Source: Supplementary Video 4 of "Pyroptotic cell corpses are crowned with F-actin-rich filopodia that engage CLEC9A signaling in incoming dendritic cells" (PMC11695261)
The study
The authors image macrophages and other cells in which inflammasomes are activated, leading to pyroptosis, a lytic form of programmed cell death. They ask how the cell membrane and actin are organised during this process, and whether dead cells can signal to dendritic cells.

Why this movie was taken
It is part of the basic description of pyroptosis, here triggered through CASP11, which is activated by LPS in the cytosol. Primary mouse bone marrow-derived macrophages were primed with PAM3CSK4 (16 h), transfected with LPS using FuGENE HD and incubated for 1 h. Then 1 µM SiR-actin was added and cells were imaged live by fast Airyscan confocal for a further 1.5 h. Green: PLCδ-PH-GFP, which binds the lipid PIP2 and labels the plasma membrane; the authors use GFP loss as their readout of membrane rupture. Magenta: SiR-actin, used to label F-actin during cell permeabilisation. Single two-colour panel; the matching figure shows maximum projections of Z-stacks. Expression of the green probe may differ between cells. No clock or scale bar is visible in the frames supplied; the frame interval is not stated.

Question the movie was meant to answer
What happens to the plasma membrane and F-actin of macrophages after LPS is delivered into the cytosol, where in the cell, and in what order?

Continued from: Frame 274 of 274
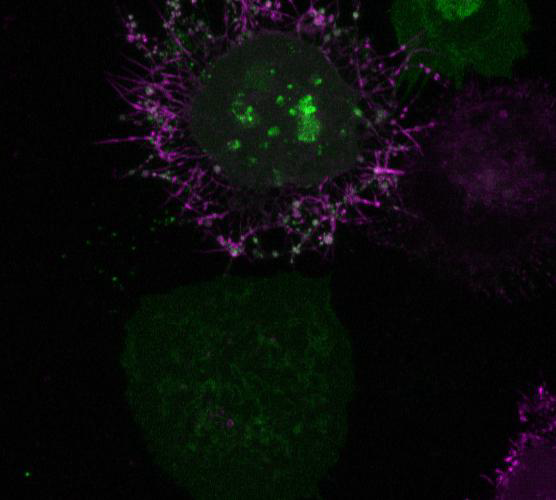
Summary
Cytosolic LPS is known to activate CASP11, which cleaves gasdermin D to form membrane pores; neither protein is imaged here. The macrophages die one by one. The very faint neighbour slowly gathers a central SiR-actin haze (from about frame 70), loses it as its margin begins to stain (141–152), reorganises into a domed body in one step (153), then loses PLCδ-PH-GFP as SiR-actin rises (153–166). A reporter-negative cell below stains slightly later. The brightest cell ruffles and probably forms macropinosomes until about frame 166, has stopped by 201, and extends long, filopodia-like processes by 226. These bead, and faint SiR-actin joins them by 245. At 246 the reporter contracts into a diffuse dome about half the former footprint. It enters the probable nucleus and drains through 274, leaving a corpse ringed by F-actin-rich processes. Swelling probably lifts the body while adhered processes stay behind, but probe released from PIP2 would also desert the thin lamella. The lower cell and the upper neighbour keep their reporter to the end. Real times are unknown because the frame interval is not given.

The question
The movie answers this partly. In the brightest cell, ruffling stops, thin processes extend (201–226), SiR-actin faintly marks their beads (by 245), the body domes (246), and then reporter loss and strong labelling of the processes run together (247–274). The very faint cell shares the later order: margin staining, doming, then reporter loss with rising SiR-actin; only the brightest cell visibly grows processes first. A nigericin-treated macrophage in the same study also smooths, grows thin processes and then loses reporter from a diffuse body within about two minutes. F-actin therefore persists at the periphery, while the brightest cell's body shows little. Strong staining appears only in failing cells, so it mainly reports access to actin and does not prove new assembly; weak body signal does not prove actin loss. Reporter loss shows leakage or PIP2 loss, but does not separate gasdermin pores from NINJ1 rupture. There is no untransfected control or pore marker.

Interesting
1. The dead cell leaves an F-actin-rich fringe reaching its upper neighbour. DNGR-1 on dendritic cells is known to bind exposed F-actin (PMC7018937), so the fringe could be a ligand. Its persistence is clear; that role is a guess. Apply soluble DNGR-1 to unfixed corpses, then co-culture with wild-type or DNGR-1-deficient dendritic cells.

2. In two cells the margin stains faintly several frames before the body domes, so permeability may begin there, or damaged membrane may be shed. The order is fairly certain, the cause uncertain. Image tagged gasdermin D and CHMP4B with size-graded impermeable dyes, and compare gasdermin D- and NINJ1-deficient cells.

3. Central granules hold PLCδ-PH-GFP after the soluble probe drains, as they do in the nigericin-treated cell. They could be sealed macropinosome-derived compartments, internal PIP2 or aggregate. Retention is clear; identity is not. Preload dextran to mark macropinosomes, compare a PIP2-binding mutant probe, and bleach granules to test exchange.

